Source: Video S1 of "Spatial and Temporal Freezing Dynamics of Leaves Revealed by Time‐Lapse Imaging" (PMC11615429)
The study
The authors clamp a low-cost Raspberry Pi camera and a fine-wire thermocouple onto leaves of the frost-tolerant shrub Lonicera × purpusii (Purpus honeysuckle) to follow freezing and thawing of leaf tissue, and test how cooling and warming rates affect leaf recovery.

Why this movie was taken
It shows the raw time-lapse of one areole (mesophyll bounded by veins) in a green leaf still attached to the shrub outdoors, through a natural winter night and the next day (day 28 of 2021). No stain or label is used. Top: colour image of about 1 mm² (90 × 90 camera pixels, so about 1 mm across). Images were taken every 3 min. Bottom: a graph against clock time (labels 17:00 to 13:00). Red is leaf temperature (right axis; horizontal line is 0°C). Black and grey are mean pixel brightness (left axis) of two 0.01 mm² squares, marked on the inset grid: black contains mostly vein, grey mesophyll. Brightness changes are used to judge the state of water in the tissue.

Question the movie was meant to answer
When and where in the areole does the tissue's appearance change as leaf temperature changes, and do vein and mesophyll differ?

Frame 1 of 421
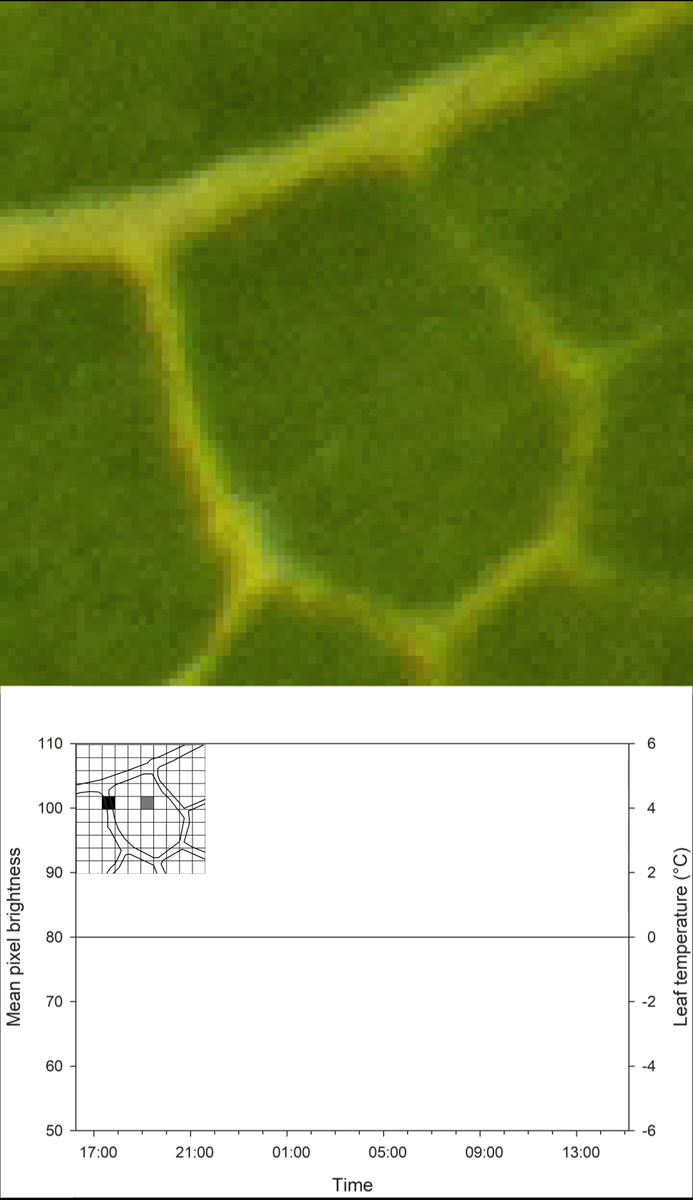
This living leaf is divided by its veins into areoles, each a patch of photosynthetic mesophyll. The veins carry water in xylem and sugars in phloem. Here they stand out as a pale network, probably because they and their surrounding sheath tissue hold little chlorophyll, while the chloroplast-packed mesophyll absorbs strongly and looks dark. Between the mesophyll cells, normally, lie air spaces lined by wet cell walls, and the many air-water boundaries scatter light back out.

That optical structure makes freezing visible without a stain. In frost-tolerant leaves generally, ice forms outside the cells and, having a lower water potential than the supercooled sap, draws water out through the plasma membranes. The cells shrink and dehydrate but escape lethal ice inside them. Ice or liquid filling the air spaces should change scattering, and so brightness. The night will test whether vein and mesophyll change together, at what leaf temperature, and whether thawing reverses it.

At the start, in late afternoon, the areole is probably unfrozen: its mesophyll is evenly textured, with no patches or fronts, and the veins bounding it are sharply distinct. No temperature or brightness trace has been drawn yet, so this state is inferred from appearance alone.

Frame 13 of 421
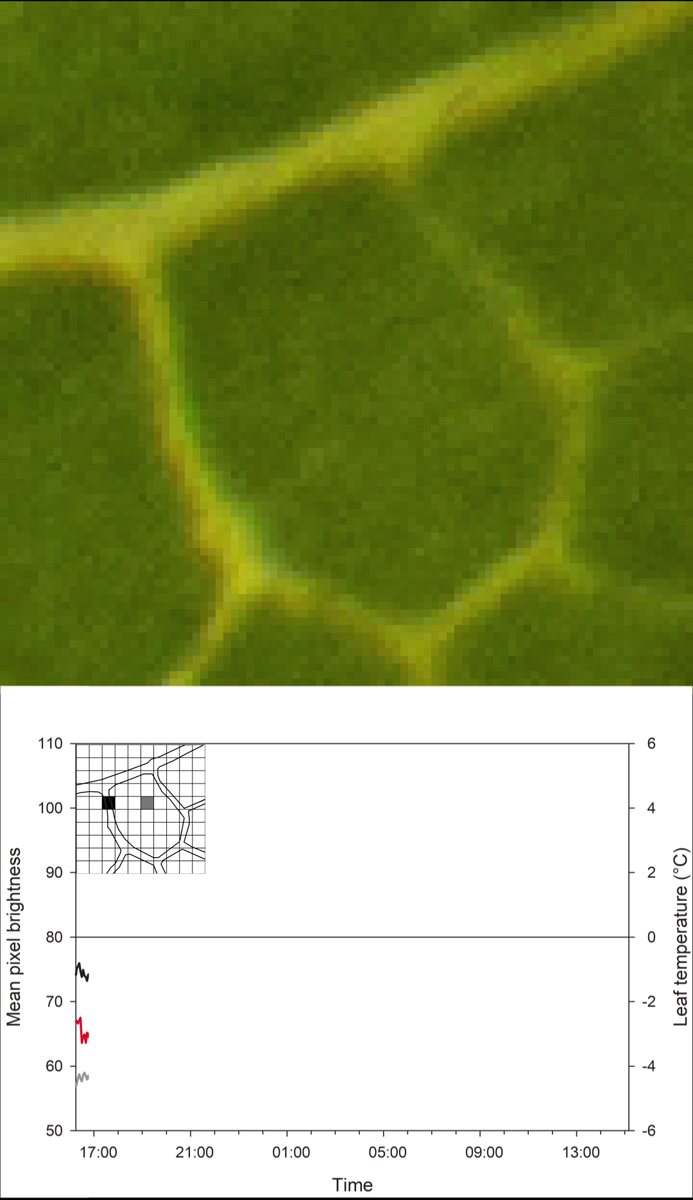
The leaf is already below 0°C, at about −2.6°C when the trace begins around 16:15, falling within minutes to just below −3°C and ending near −3°C. The tissue shows no matching response: vein brightness stays near 74–76 and mesophyll near 58, with only small fluctuations, and no patch or front appears in the areole.

This makes my earlier "probably unfrozen" too confident, because even texture fits two states. The water may be supercooled, as leaf water commonly is at a few degrees below zero until ice nucleates or spreads in from the stem. Or ice may have formed in the air spaces before recording began, with the cells already partly dehydrated. The temperature drop is the wrong direction for an exotherm, the brief warming from heat released as water freezes, and the slight rise after it is within the trace's jitter. A later step in brightness, on freezing or on thawing, should tell these apart.

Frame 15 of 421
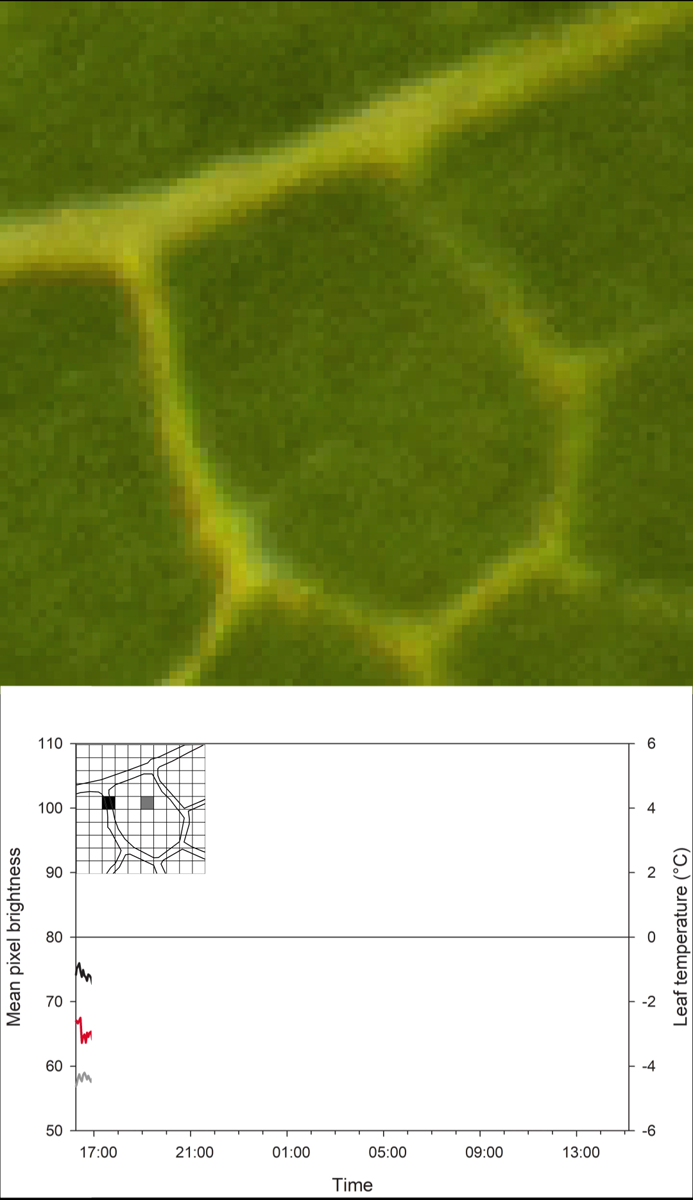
The leaf holds the same water state over these six minutes, whichever state that is. Its temperature stays close to −3°C, mesophyll brightness stays near 58, and the vein sits near 73. That is a point or so below where the vein was, within its usual fluctuation, so I would not read it as water leaving or freezing in the xylem. The mesophyll looks marginally lighter for one image and then returns, with no boundary spreading from the veins, as expected from changing light or camera noise rather than ice.

A leaf this thin normally comes to thermal balance with its surroundings within minutes, so a steady temperature suggests neither strong cooling nor a large release of freezing heat. Both earlier possibilities survive: supercooled water that has not met an ice nucleus, or extracellular ice already in near-equilibrium with dehydrated cells, which would change little until the temperature does.

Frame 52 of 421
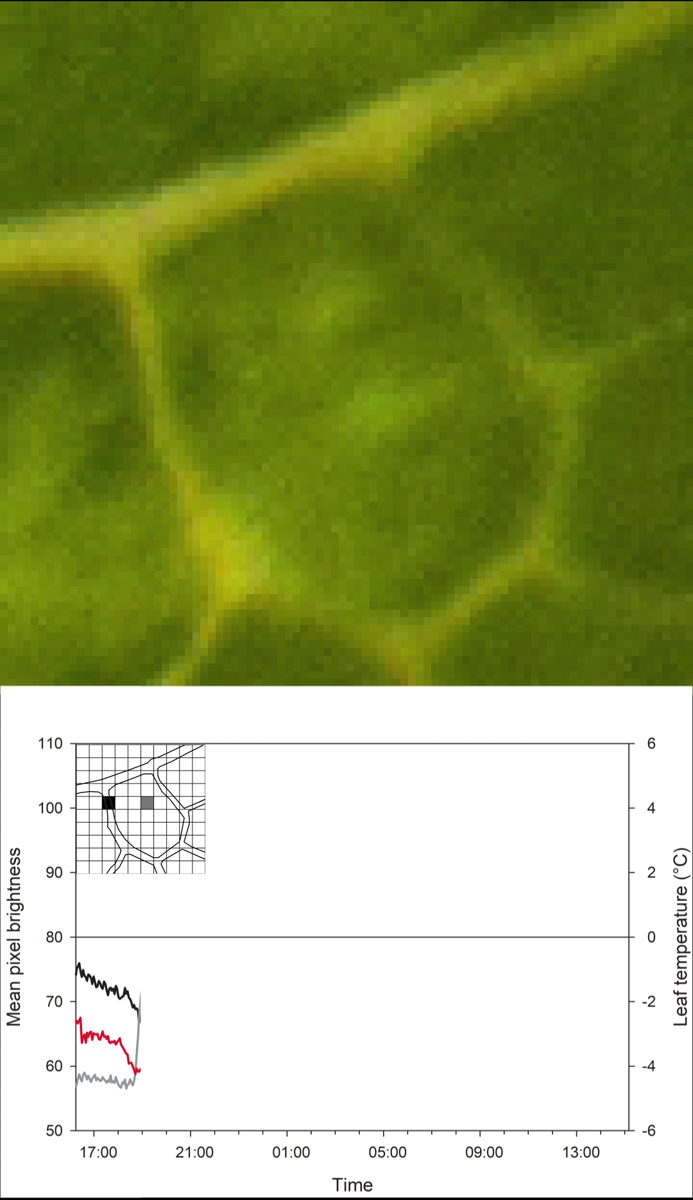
The mesophyll is now changing its water state, probably because ice is forming in its air spaces and drawing water from the cells. As the leaf cooled from about −3 to −4.2°C, mesophyll brightness stayed near 57–58, then jumped to about 70 within roughly 15 minutes, just before 19:00. Lighter patches appeared first in the neighbouring areole at about 18:30, minutes later in this areole's interior, then beyond the upper vein. Each patch starts separately inside its areole and grows outward, while mesophyll along the veins stays dark. That argues against one front advancing from the veins, and against a lighting change. This areole's patch begins close to the inner end of a fine pale strand leading in from the lower junction, possibly a blind-ending veinlet, so ice could still have arrived through the xylem.

The vein square's slide from about 73 to 67 is not evidence of water leaving the vein. The vein itself keeps nearly the same brightness while it shifts sideways by about 0.02 mm, partly out of its fixed square.

Cooling pauses near −4.15°C for about 20 minutes during the jump. That could be heat released by freezing, but similar pauses occur without any brightening, so it is not a clear exotherm. First freezing and expansion of existing ice both remain possible, and cell shrinkage and ice-altered scattering could both brighten the tissue.

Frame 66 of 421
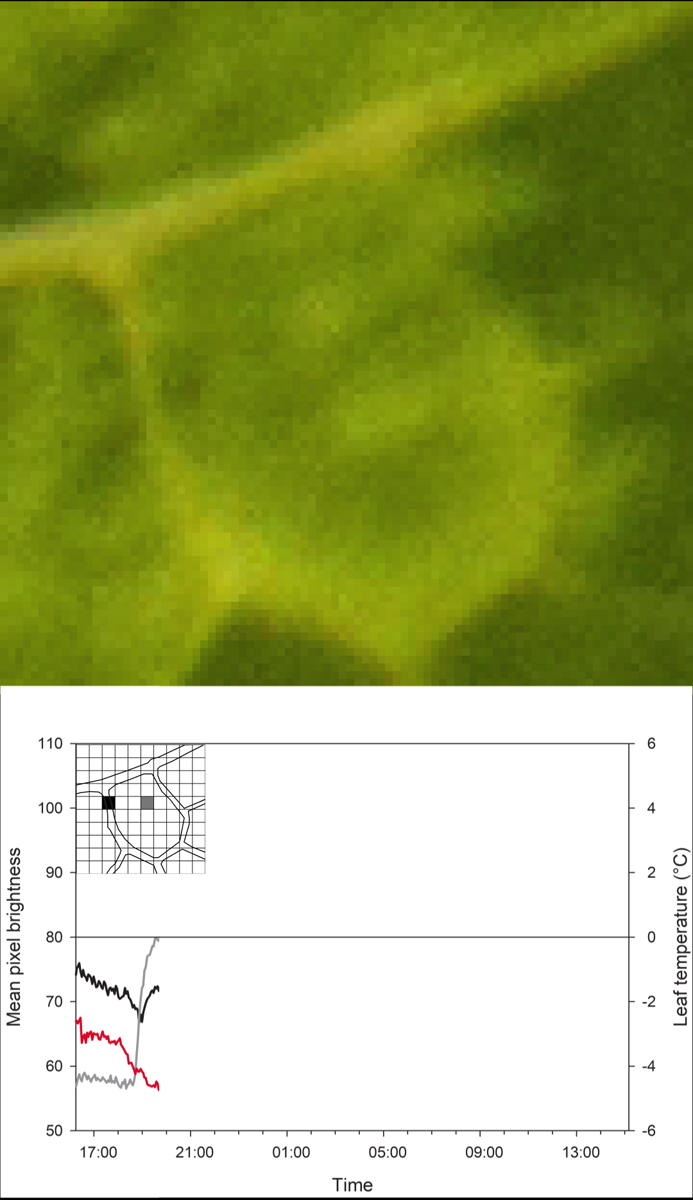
The areole now behaves as a single freezing compartment. Over about 45 minutes its lighter state spreads outward from the interior patches to the far margin and stops sharply at the bounding veins there, while mesophyll just beyond stays dark. Veins and their sheath tissue probably slow ice from passing between neighbouring air spaces. The areole above the upper vein brightens over the same period, from its own patch and not from an edge shared with this one. Late in the interval, lighter areas also appear in the areoles beyond the far margin, whether by ice crossing or by separate nucleation, while the areole below the lower junction remains as dark as before freezing.

Mesophyll brightness climbs from about 70 to 80, rapidly and then more slowly, as the leaf cools to about −4.6°C. That slowing suits cells losing water to ice until they approach equilibrium. Areole-by-areole change at nearly one temperature favours new ice entry over uniform growth of existing ice, though no clear exotherm confirms it.

The vein square rebounds from 67 to 72 as the vein moves further toward its edge and the mesophyll filling the square brightens. The vein strips themselves do not measurably brighten, so neither the dip nor the recovery tracks xylem water.

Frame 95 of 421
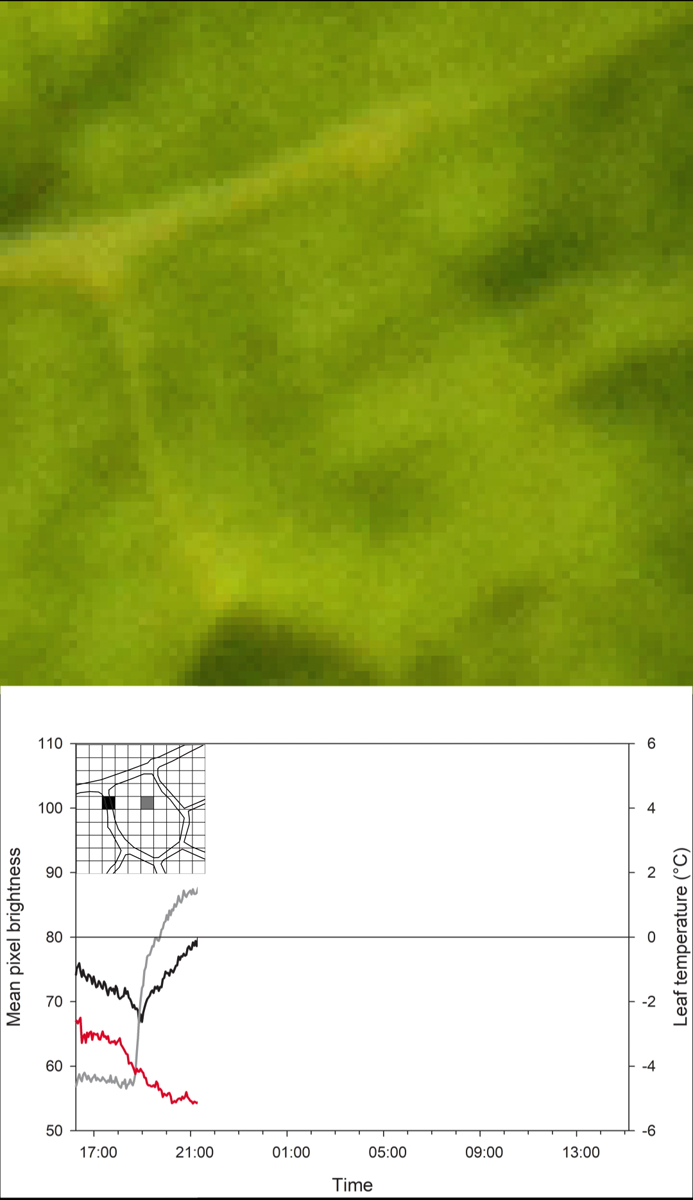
The sampled mesophyll is probably drawing nearer to equilibrium with extracellular ice. Its brightness rises only from 80 to 87 in about 95 minutes and flattens as leaf temperature settles near −5°C. At a steady temperature, water stops leaving the cells once their concentrated sap matches the ice's water potential, which would explain the slowing.

Neighbouring areoles lighten one after another, first beyond the far margin, then toward the lower right of this one, yet dark pockets persist, most sharply in the areole just below the lower junction. The veins therefore seem to delay the change rather than block it. That pocket is no darker than it was before freezing, when its mesophyll matched the sampled areole. So it is not intrinsically denser tissue; it is most simply supercooled mesophyll that ice has not reached.

The vein square climbs from 72 to 79, but most of it now probably covers mesophyll beside the vein, which has moved to the square's edge. The bounding veins keep nearly their evening brightness. They lose contrast because the mesophyll has brightened to match them, so nothing here shows freezing inside the vein.

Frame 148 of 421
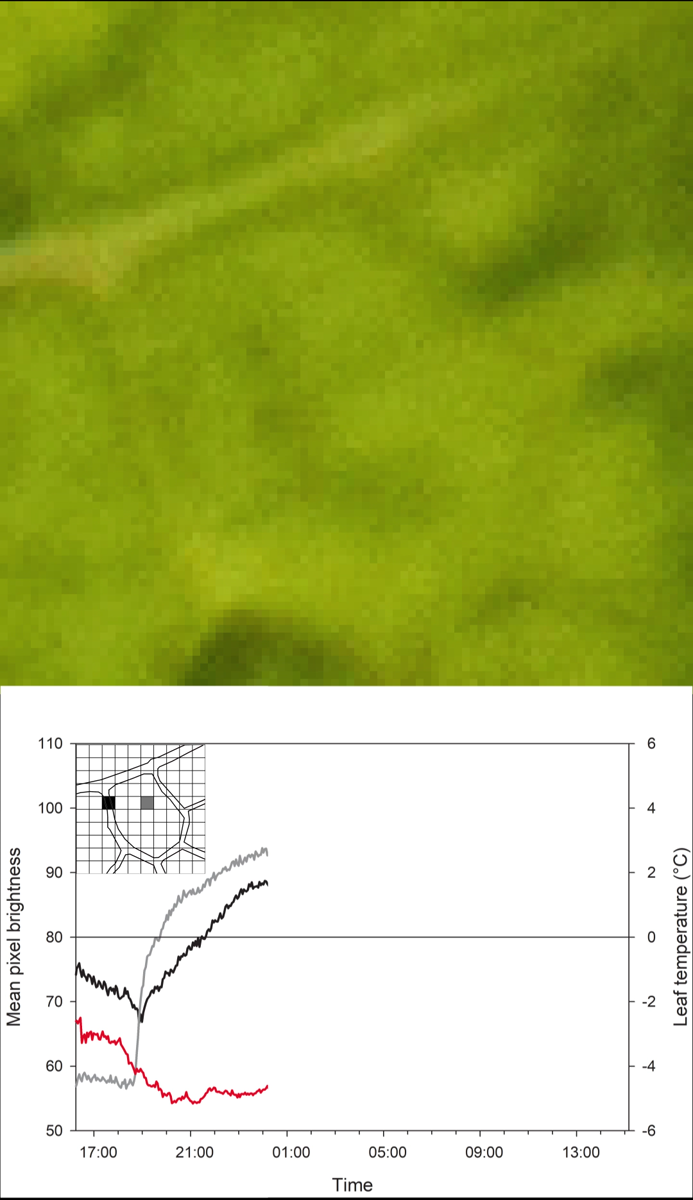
The mesophyll is probably still losing water to extracellular ice, so my near-equilibrium reading was premature. Over about 170 minutes, to just after midnight, its brightness rises slowly from 87 to 93 although the leaf warms slightly, from about −5.1 to −4.7°C. At equilibrium, that warming should return a little water to the cells and stop or reverse the trend. Slow water transport from cells to ice, or ice rearranging in the air spaces, could keep it going.

The vein square gains more, from 79 to 88, but it now probably samples mainly mesophyll beside the side vein. This marginal tissue appears to change later than the interior, which suits ice spreading outward toward the veins. The side vein disappears because the mesophyll reaches its brightness; the thicker upper vein, brighter to begin with, stays visible and scarcely changes.

The dark pocket below the lower junction starts to lighten at last, slowly at first, about three hours after the sampled areole did. The one toward the far margin softens gradually too. Neither shows the abrupt jump seen earlier, so ice may be entering slowly or cells there may be giving up water slowly, but the pocket is following the same course late.

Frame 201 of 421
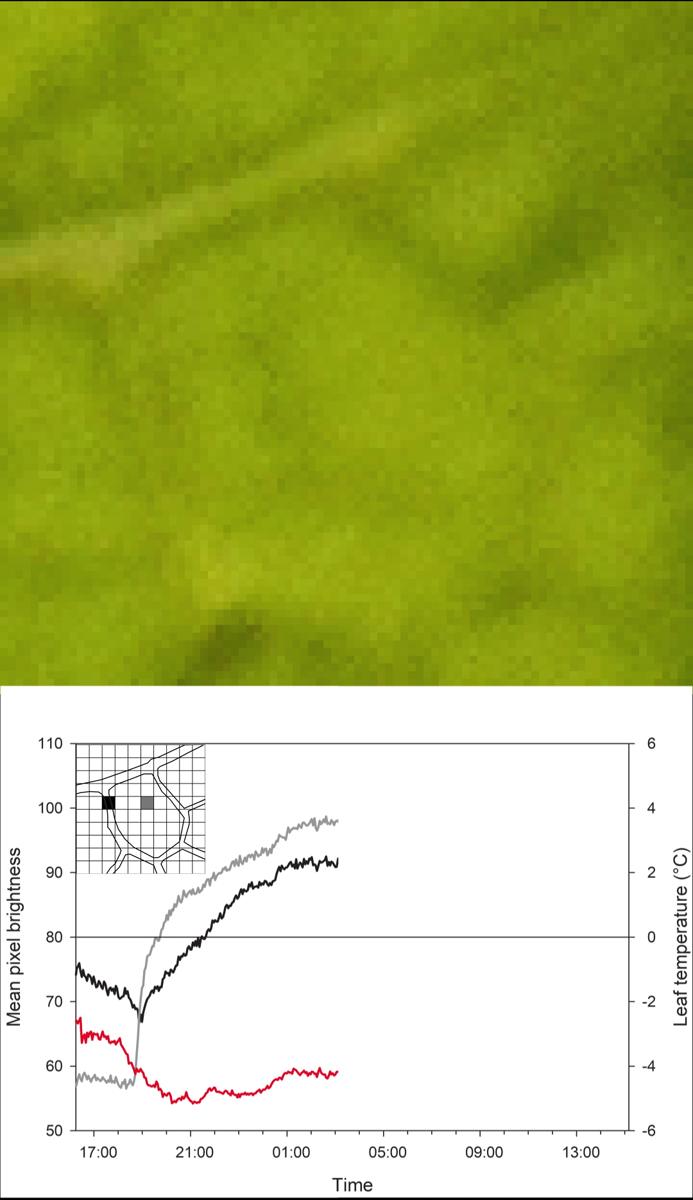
The areole appears to settle into a stable frozen state, with its cells probably close to balance with extracellular ice. Both squares plateau in the last hour or so before about 03:00, mesophyll near 98 and the vein square near 91–92, while the leaf holds near −4.2°C. At roughly this temperature early in the evening, just before the jump, the mesophyll was only about 57. This strong hysteresis fits supercooled tissue that later received ice better than a state set by temperature alone.

Before the plateau, both squares step up by about 3 points as the leaf warms from −4.7°C. Warming should melt some ice and rehydrate cells, so brightness is not a simple gauge of dehydration. Ice rearrangement, surface frost or a lighting change could contribute.

The areole below the lower junction makes most of its change now, some five hours after the sampled one. It brightens fastest during that same warming and continues to lighten until only a narrow dark remnant is left. Ice spreading into it late, with its cells then dehydrating, fits best; that this happens while the leaf warms shows that cooling was not the trigger.

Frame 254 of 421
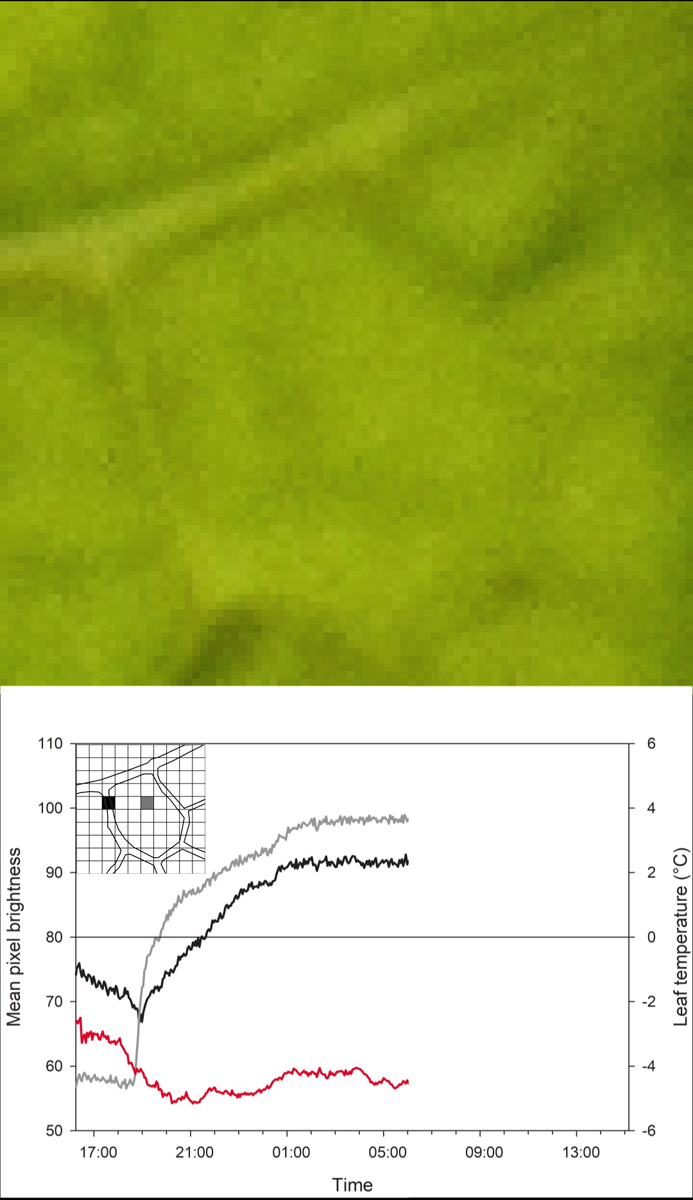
The frozen areole holds a stable optical state for these three hours, to about 06:00. Mesophyll stays near 98 and the vein square near 91–92, although the leaf cools from about −4.1 to −4.7°C after 04:00 and then recovers slightly.

If the cells are near equilibrium with extracellular ice, that cooling should lower the ice's water potential by about 0.7 MPa and draw out a further modest share of their water. Neither trace registers it. Brightness therefore probably reports that ice has entered and rearranged the tissue, or it has saturated, rather than tracking each increment of dehydration. The earlier 3-point rise on warming is not reversed by this cooling either, so it was not a simple reversible temperature effect.

The late areole below the lower junction lightens a little further and levels off with the rest of the leaf, so the delayed freezing there has run its course. Its dark remnant persists just under the vein. Before freezing this tissue was no darker than the sampled mesophyll, so intrinsic density does not explain it; less ice in that strip, or a shadow cast as the dehydrated surface deforms, remains possible. Thawing will be the more informative test.

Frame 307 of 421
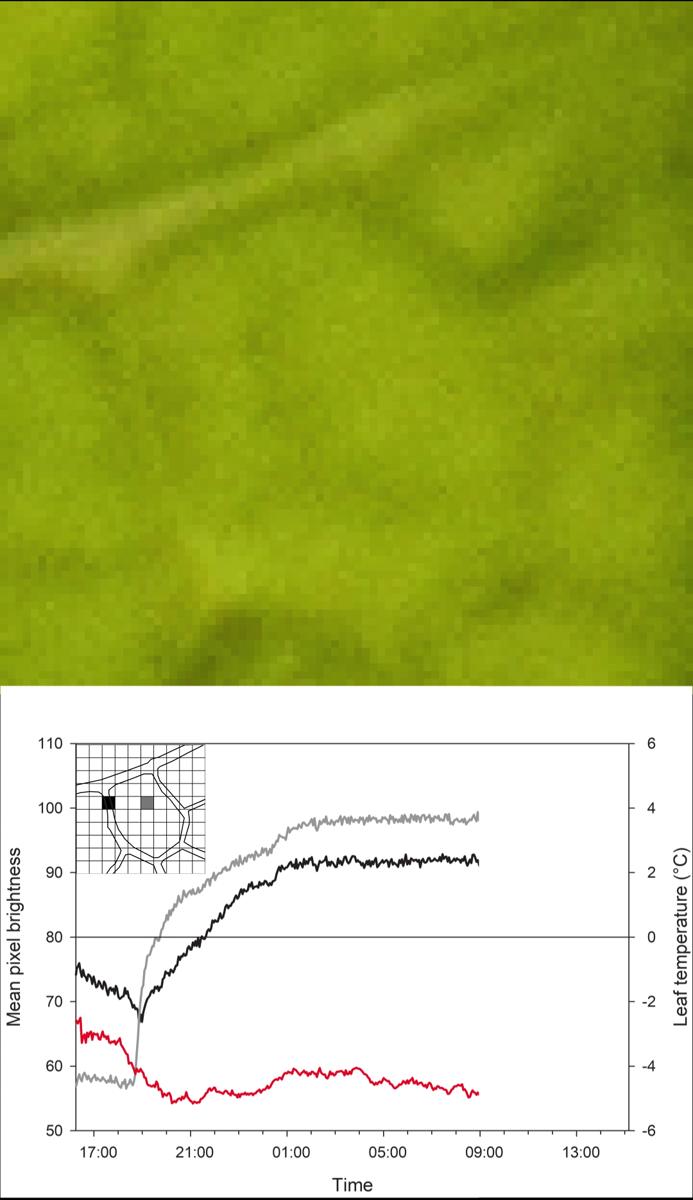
The areole stays frozen into the morning, with its cells probably still close to balance with extracellular ice. From about 06:00 to 09:00 the leaf cools slowly from −4.5 to about −4.9°C, yet mesophyll stays near 98 and the vein square near 92. This cooling remains milder than the evening's low of about −5.1°C, so any further water loss would be small, and the steady brightness again fits a signal that no longer tracks it.

Midwinter sunrise probably falls within this interval, but neither trace shifts. If so, the camera's own illumination dominates, which makes changing daylight an unlikely cause of the evening jump.

The spatial pattern is equally steady. The areole beyond the far margin keeps its pale centre and darker border, and the remnant below the lower junction keeps essentially its size and contrast. No areole shows further ice entry or early melting, so all the compartments in view appear to have reached the same lasting frozen state, whatever time each of them froze.

